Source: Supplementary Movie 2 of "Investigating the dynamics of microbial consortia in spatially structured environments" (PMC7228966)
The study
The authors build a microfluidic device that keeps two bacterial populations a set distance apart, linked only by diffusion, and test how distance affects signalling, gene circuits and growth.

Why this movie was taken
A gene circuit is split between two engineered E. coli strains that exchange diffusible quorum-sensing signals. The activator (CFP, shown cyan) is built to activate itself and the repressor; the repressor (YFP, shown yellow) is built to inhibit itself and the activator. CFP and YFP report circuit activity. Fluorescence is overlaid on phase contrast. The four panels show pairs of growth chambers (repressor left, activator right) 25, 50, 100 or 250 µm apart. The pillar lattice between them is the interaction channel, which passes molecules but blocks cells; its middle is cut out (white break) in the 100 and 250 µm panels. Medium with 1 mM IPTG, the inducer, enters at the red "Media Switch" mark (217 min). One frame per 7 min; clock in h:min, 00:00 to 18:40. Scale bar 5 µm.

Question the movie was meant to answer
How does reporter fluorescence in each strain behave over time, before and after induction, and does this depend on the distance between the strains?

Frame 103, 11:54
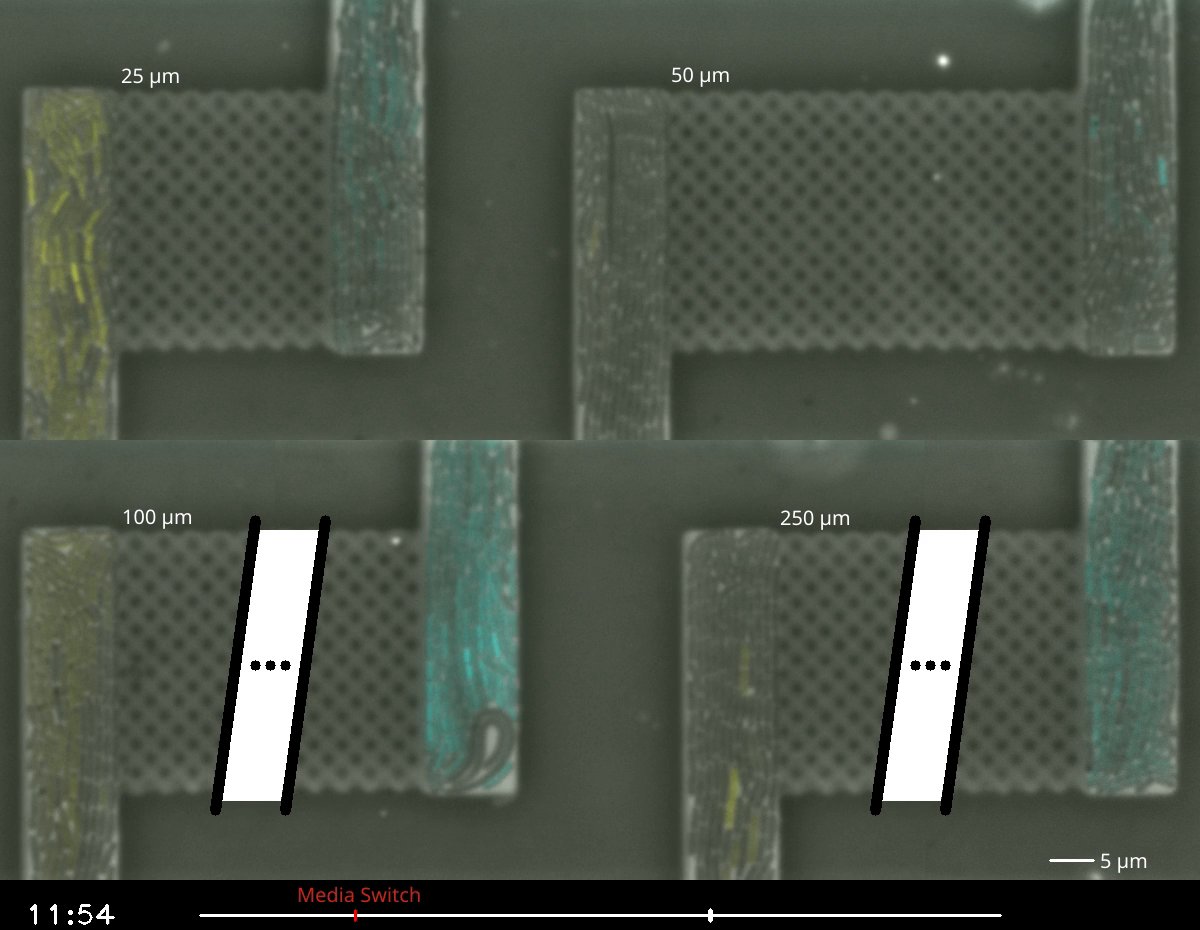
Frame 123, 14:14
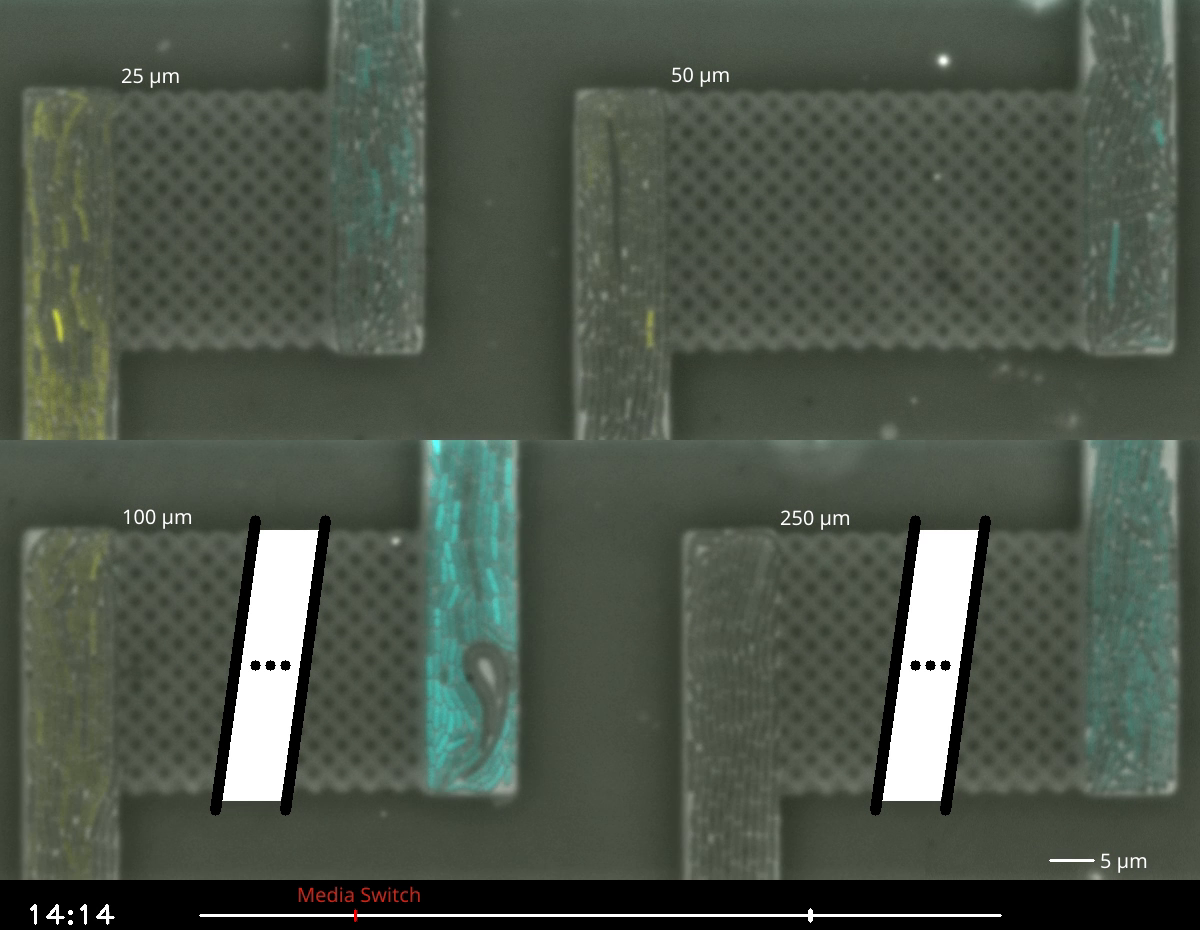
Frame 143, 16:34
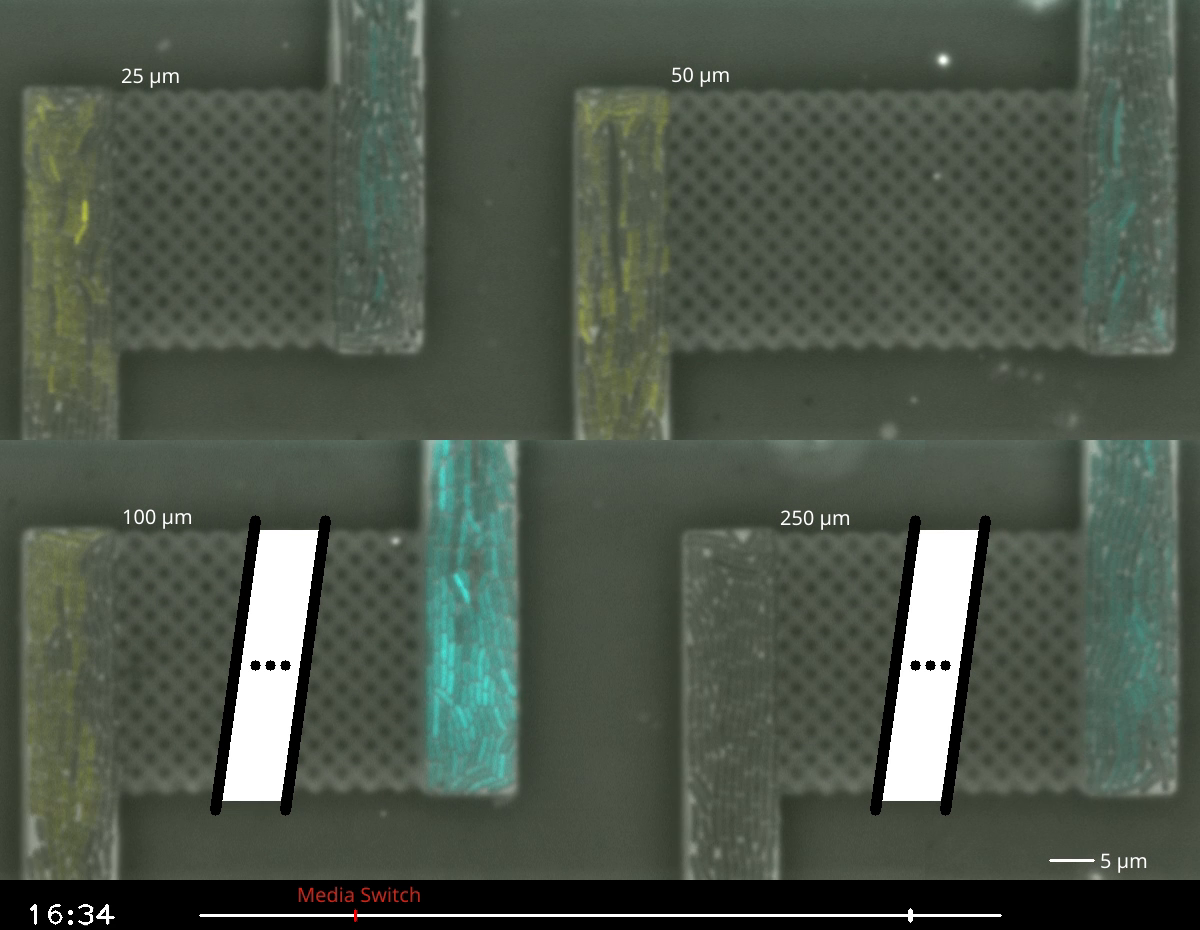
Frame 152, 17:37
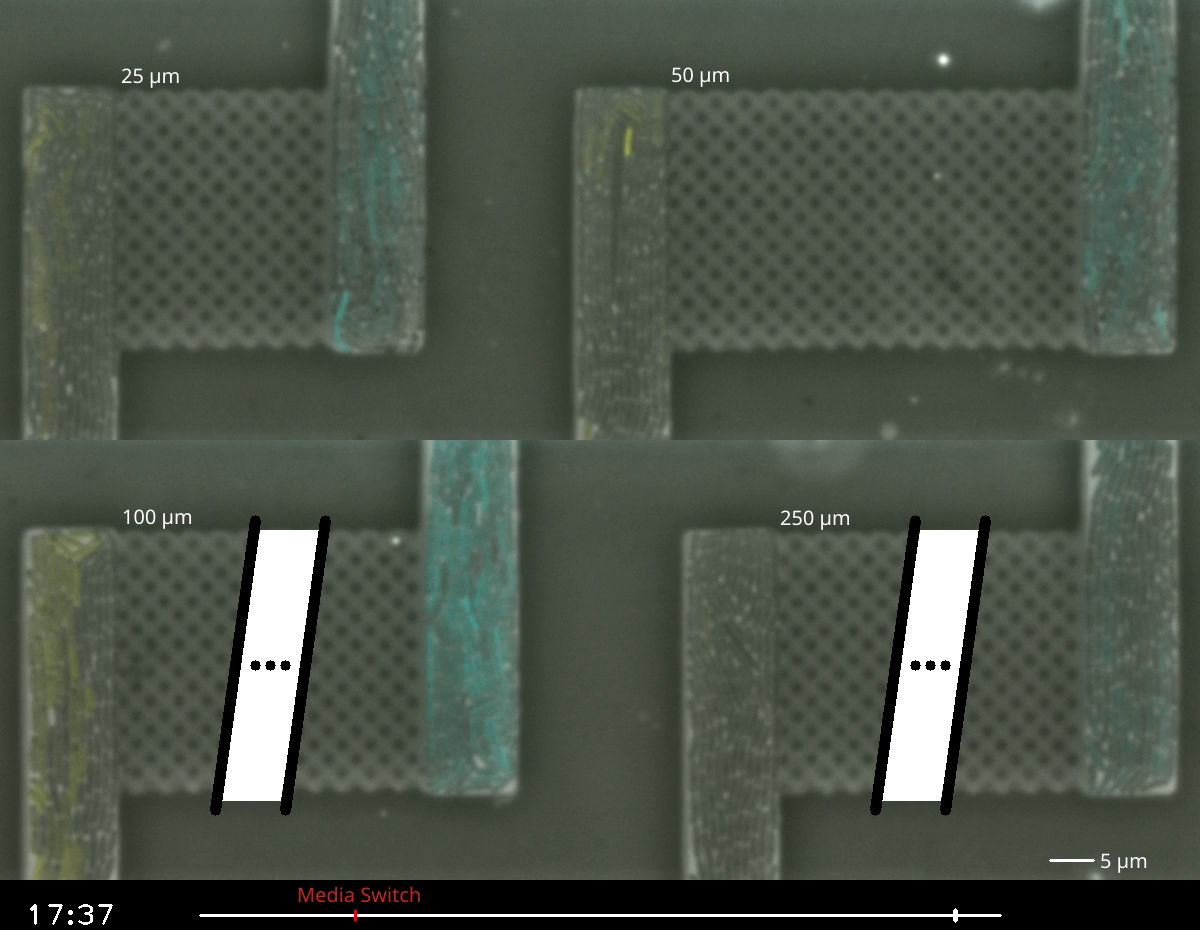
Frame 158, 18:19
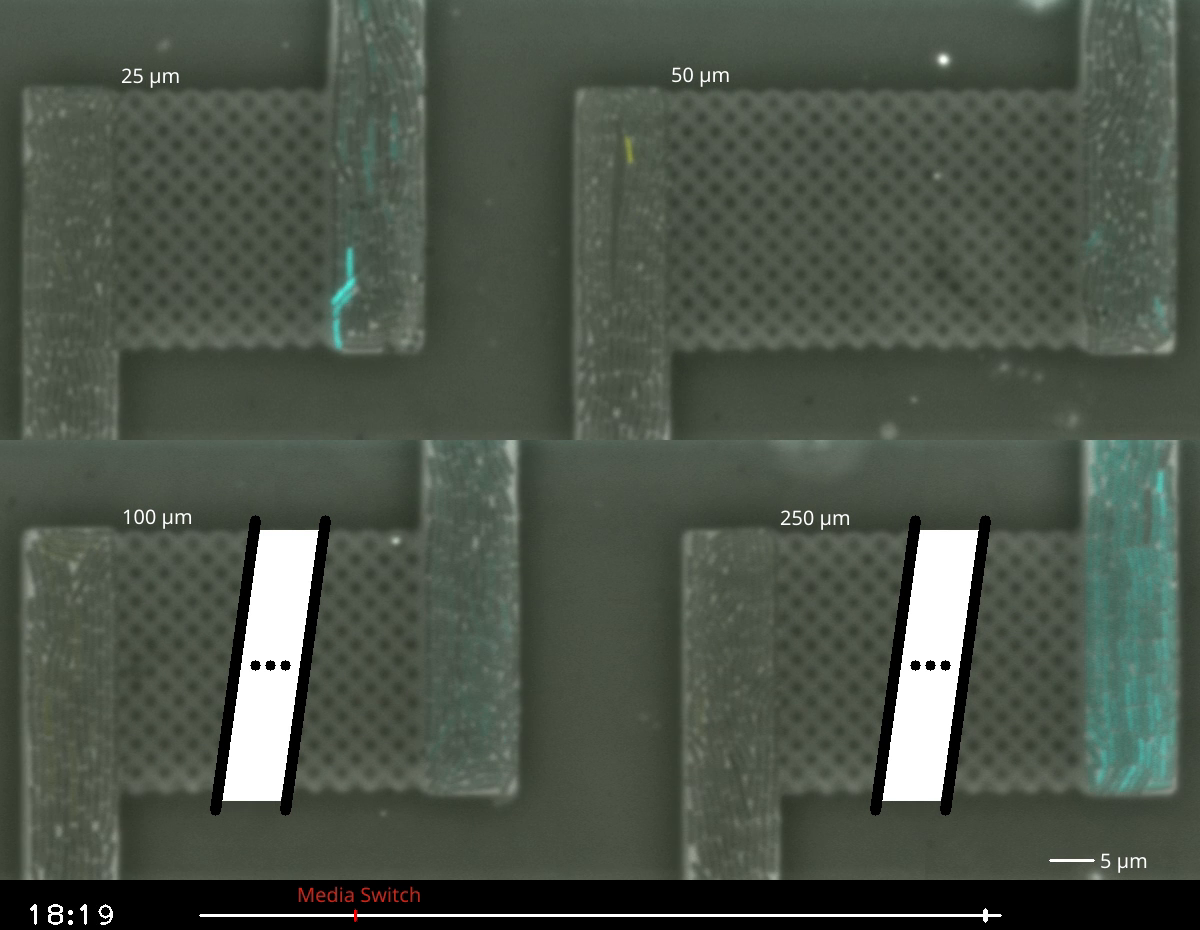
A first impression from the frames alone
Activators change from pulsing to a sustained ON state for over five hours, then collapse together. After three CFP pulses, this population climbs from about 11:26, stays bright until about 17:02 and goes nearly dark by 18:05. Cells keep growing and pushing outward, so CFP must be continually made. YFP opposite falls and returns in this interval without ending it; collapse follows the strongest YFP seen at this spacing (16:48-17:02). Inference: self-activation may create a second stable state that ends only above a repression threshold. A drop in activator signal, or a transient subpopulation with higher circuit dose that was later washed out, could also explain it.

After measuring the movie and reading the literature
Bacterial oscillator sticks ON, then switches off
In one chamber pair 100 µm apart, engineered activator bacteria stop pulsing, glow for about six hours and then dim together within about an hour; the source paper's supplement already plots this trace, and its cause is untested.

What cannot be decided comes first: there is no dose series, signal measurement or isolated activator population here, so neither the cause of the ON state nor any memory is shown.

The activator strain makes a signal that turns on its own circuit; its partner returns a signal that shuts it down. The first reader saw the 100 µm activators stop pulsing, stay bright for over five hours and go dark together. That is real, in one of the movie's four activator chambers. CFP climbs from a trough near 11:05, stays above a level of 20 for 371 minutes, peaks at 17:02 and is near baseline by 18:12. Thresholds scaled to each chamber give 322-364 minutes against at most 147 elsewhere. Doubling stays at 36-45 minutes, so the protein must keep being made. The state is a rippled ramp, and CFP is climbing again at the end.

Two of two patches followed along the growth flow dim in place, about as fast as an earlier pulse fell. Replacement by a dark lineage is therefore unlikely, though single cells were not tracked.

Why it sticks and stops is open. Four of four small YFP rises between 11:05 and 14:14 fail to end it, and the collapse follows the largest. That suits a self-activating population under coupling too loose to reset it each cycle. But visible YFP was hardly lower during the ON phase than during pulsing (3.5 against 4.1). Three of six completed falls at 250 µm have no preceding YFP onset. In print, one replicate falls with YFP near zero and another ignores a large pulse. A threshold is not established. An empty space under a dark arch also occupied the closed end for over seven hours; its start and end do not match the ON state, but it overlaps most of it. YFP at 25, 50 and 100 µm rises in the same frame before the collapse, so a shared cue remains possible.

The finding is not new. Supplementary Fig. 8c, fourth row, plots this trace with its collapse, as an accepted replicate; four of seven accepted 100 µm replicates show a clear long rise by eye, and three of those fall before the end. The text describes an approach to a constitutive ON state. Fig. 4 and Supplementary Figs. 9 and 16 add only summaries. Population-level bistable quorum sensing is known (PMC12505975). What remains is an untested idea about memory; activators alone, dosed up and then down with repressor signal, would decide it.

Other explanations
1. Bistable, history-dependent ON state ended by a repression threshold, about 18%. For: similar small YFP rises (06:18 and 09:20, rise 4-6) came before falls of CFP earlier, yet rises of 2-7 during the ON phase did not end it. Against: rows 1 and 7, and the 250 µm falls without YFP. No hysteresis test.
2. Local effect of the empty space and dark arch, about 12%. Present from frame 73 to about 140, so it overlaps most of the ON phase. Against: it arose during normal pulsing and CFP still rose after it left; other replicates ramp, but their chambers cannot be seen.
3. Chip-wide medium, inducer or carried signal, about 12%. For: YFP at 25, 50 and 100 µm starts rising in the same frame (143); rows 4, 6 and 7 fall near 1000-1050 min. Against: the 250 µm activator peaked at 16:20 and was rising while this one fell. A shared phase set by the medium switch would also give coincidences.
4. Transient high-dose lineage washed out, about 5%. At least 86% of the measured area is lit from 12:01, and moving patches dim in place. Single lineages untracked.
5. Imaging or display artefact, below 1%: other panels pulse in the same frames and the authors' plot shows the same curve.
The rest is unassigned.

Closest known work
PMC7228966 (source, opened by passages and figures): the same chamber and trace; reports approach to constitutive ON with distance; leaves the collapse undiscussed.
PMC12505975 (opened by passages): population-level bistability and hysteresis in Pseudomonas las quorum sensing. Same: self-activating signal, whole population switching. Different: density at steady state, no repressor strain, no distance.
PMC3700772 (opened by passages): positive-feedback circuit in E. coli whose population dynamics obscure hysteresis. Same: engineered positive feedback and caution that ON/OFF fractions reflect growth. Different: batch culture, no two-strain oscillator.
PMC7374166 and PMC3244268: search results only, not opened. The original two-strain oscillator paper (ref. 43) could not be read (id tried from memory not in the collection).
Left as new: at most the untested idea that the ON state here carries memory.

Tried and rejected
Slower growth as the reason for persistence: rejected, doubling 36-45 min. Washout of ON cells: not supported by 2 of 2 flow-following patches. Saturation and repeated frames: rejected. Simple weakening of visible YFP during the ON phase: tested and not supported (3.5 against 4.1); this lowered my first estimate. A YFP pulse needed for every CFP fall: rejected at 250 µm. Missing tests that cannot be run: hysteresis dose series, plasmid copy number, signal measurement, single-cell lineages. Half-times depend on display offset and are compared only within this chamber.

